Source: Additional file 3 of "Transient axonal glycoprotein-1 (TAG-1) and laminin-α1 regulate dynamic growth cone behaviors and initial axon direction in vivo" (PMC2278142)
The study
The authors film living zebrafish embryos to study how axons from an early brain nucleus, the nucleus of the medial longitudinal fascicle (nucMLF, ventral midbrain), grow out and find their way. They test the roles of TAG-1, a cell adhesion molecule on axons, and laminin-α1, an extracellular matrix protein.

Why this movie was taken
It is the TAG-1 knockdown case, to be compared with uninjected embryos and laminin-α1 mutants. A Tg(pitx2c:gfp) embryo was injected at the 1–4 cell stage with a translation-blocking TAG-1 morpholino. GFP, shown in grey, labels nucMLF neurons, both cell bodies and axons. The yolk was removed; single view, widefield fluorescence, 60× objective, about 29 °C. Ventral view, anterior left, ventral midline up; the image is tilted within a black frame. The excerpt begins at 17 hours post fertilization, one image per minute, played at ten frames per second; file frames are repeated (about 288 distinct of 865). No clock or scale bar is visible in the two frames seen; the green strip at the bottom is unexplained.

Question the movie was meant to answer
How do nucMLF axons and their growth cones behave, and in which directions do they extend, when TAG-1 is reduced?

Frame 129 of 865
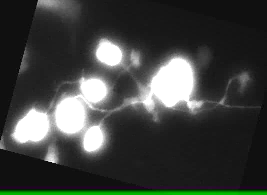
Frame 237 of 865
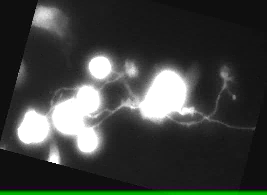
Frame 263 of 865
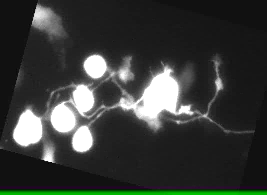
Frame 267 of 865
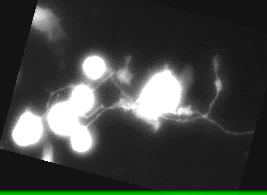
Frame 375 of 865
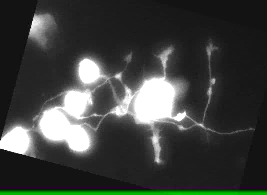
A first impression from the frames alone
Several separate growth cones start transverse growth in the same short window. Frames: within roughly 20-30 minutes, the follower resolves its fork toward the midline, the cluster puts out a medial tuft and then a lateral spike, and the anterior growth cone opens into a fork. That anterior cone had stayed a compact blob in nearly the same place since frame 1. By frames 321-345 three medial processes run almost parallel, with tips at a similar distance from the midline. Inference: such synchrony suggests a shared change, such as a midline cue becoming active or growth cones becoming newly responsive to it, rather than independent wandering from weak adhesion. Caveat: focus sharpens around frame 263, so onset times could be compressed.

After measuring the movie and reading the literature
Stray nerve fibres lengthen together; shared trigger unproven
In one fish embryo with reduced TAG-1, four stray nerve-fibre processes lengthened in the same stretch of film, but two of the four were already there, a refocus falls on the apparent start, and their later paths differ, so a shared trigger is not shown.

What is missing comes first: a shared trigger needs onset times from z-stacks of several embryos and a test of midline cues. Neither exists here, so cause and mechanism are untested, and everything below concerns four processes in one embryo.

All four lengthen between file frames 237 and 345, about 36 minutes. From the cluster centre the follower goes from 32 to 57 px, the cluster's medial process from 35 to 55, its lateral process from 35 to 62 and the anterior cone from 41 to 48. Frames 241 and 267 are equally sharp, yet only the later shows the anterior spike and cluster tuft. So this is not focus alone.

A joint START is not shown. Two of the four were there before: the follower left its axon by about frame 51-71 and pointed medially by 153-185, and the lateral process grows from a protrusion seen at 99-173. The anterior cone and cluster edge bore small spikes or filopodia at 175-225.

Timing evidence cuts both ways. All four rates rise, and all four breakpoint intervals overlap near frame 252. The follower had slowed before the window (0.76, then 0.49, then 0.61 px/min). But the two tight breakpoints lie on a refocus at 239-249 that shrinks the halo they are measured against. With eight to ten random sprouting events, by my count, three within 14 minutes has probability 0.27-0.46; four within 14 minutes has 0.025-0.065, and three within 5 minutes 0.045-0.09. Chance is thus adequate only if the follower, which started earlier, is left out.

A midline signal fits poorly: one of four grows laterally, and the medial ones later part, the anterior disappearing, the cluster's turning rostrally and the follower continuing medially. Differing fates do not exclude a common beginning. By eye, none of five other movies shows synchronous medial onset; only one of these is a TAG-1 morphant, with staggered processes. Laminin mutants have off-track processes from the first frame, and two controls show no sustained transverse growth.

The source paper's Figure 4a shows this embryo and marks three of the four processes. It reports medial and lateral misrouting at comparable frequency, mostly after an on-track start, and says nothing on synchrony. Netrin-Slit balance guides mouse MLF axons, so a midline cue is plausible in general but not shown switching on.

I conclude that this is most likely the reported TAG-1 misrouting, overlapping in time and sharpened by a refocus. A local permissive change is not excluded.

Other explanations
(1) Refocus compresses the onsets: about 60% likely to matter materially (it can act together with the best explanation). For: refocus at 239-249 sits on two tight breakpoints; filopodia precede it. Against: frames 241 and 267 have equal sharpness yet differ. Equal sharpness does not prove equal focal plane.
(2) Shared midline cue or new responsiveness to it: about 8%. For: three near-parallel medial processes at 321-345; overlapping breakpoints. Against: 1 of 4 grows laterally; the follower turned medially well before; no repeat seen in the 1 other morphant. Untested: no cue manipulated.
(3) Shared permissive change, any direction: about 10%. For: medial and lateral both accelerate near 252. Against: the same refocus; one embryo.
(4) Tissue movement: about 5%. For: the cluster's lateral drift reverses by about 2 px at about 257-273. Against: medial and lateral tips move in opposite directions from the same centre.
(5) Local coupling of the cluster-medial and lateral processes (one cell or neighbours): about 12%, that pair only. Saturation hides cell identity, so untestable here.

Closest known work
Nearest: PMC2278142 (opened; source). Same embryo, 3 of the 4 processes marked, off-track medial and lateral growth after TAG-1 knockdown, explained by loss of response to a surrounding cue and failed axon-axon contact. It makes no claim about shared onset; a midline bias is reported for bal, not for TAG1MO. Left as new: only the temporal overlap in one embryo, cause unknown.
PMC4118263 (opened): mouse MLF pioneers are positioned by a balance of Netrin attraction and Slit repulsion. Same tract; fixed-tissue genetics, no onset timing; it notes zebrafish MLF axons appeared normal in the earlier perturbations it cites.
PMC3507651 (abstract in search only, not opened): zebrafish spinal CoPA axons at the midline; single neurons, no synchrony across cones.

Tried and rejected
Fixed-threshold topmost-row tracking: medial tips confounded by a soma blob and tissue drift, so tips were re-measured from the cluster centre. Axon width as focus measure: unstable, the sampled column changed branch; sharpness-matched frames used instead. Splicing as cause of the synchrony: rejected, no jumps in 237-345. Pure focus artefact: rejected by 241 versus 267. Tight lateral breakpoint as proof of a first onset: rejected, the protrusion pre-exists and the refocus coincides. Not run: tip tracking in the other movies, and a simulation with a realistic, non-uniform onset rate. Searches for published synchronous onset returned none in titles and abstracts of open papers, which is not proof of absence.

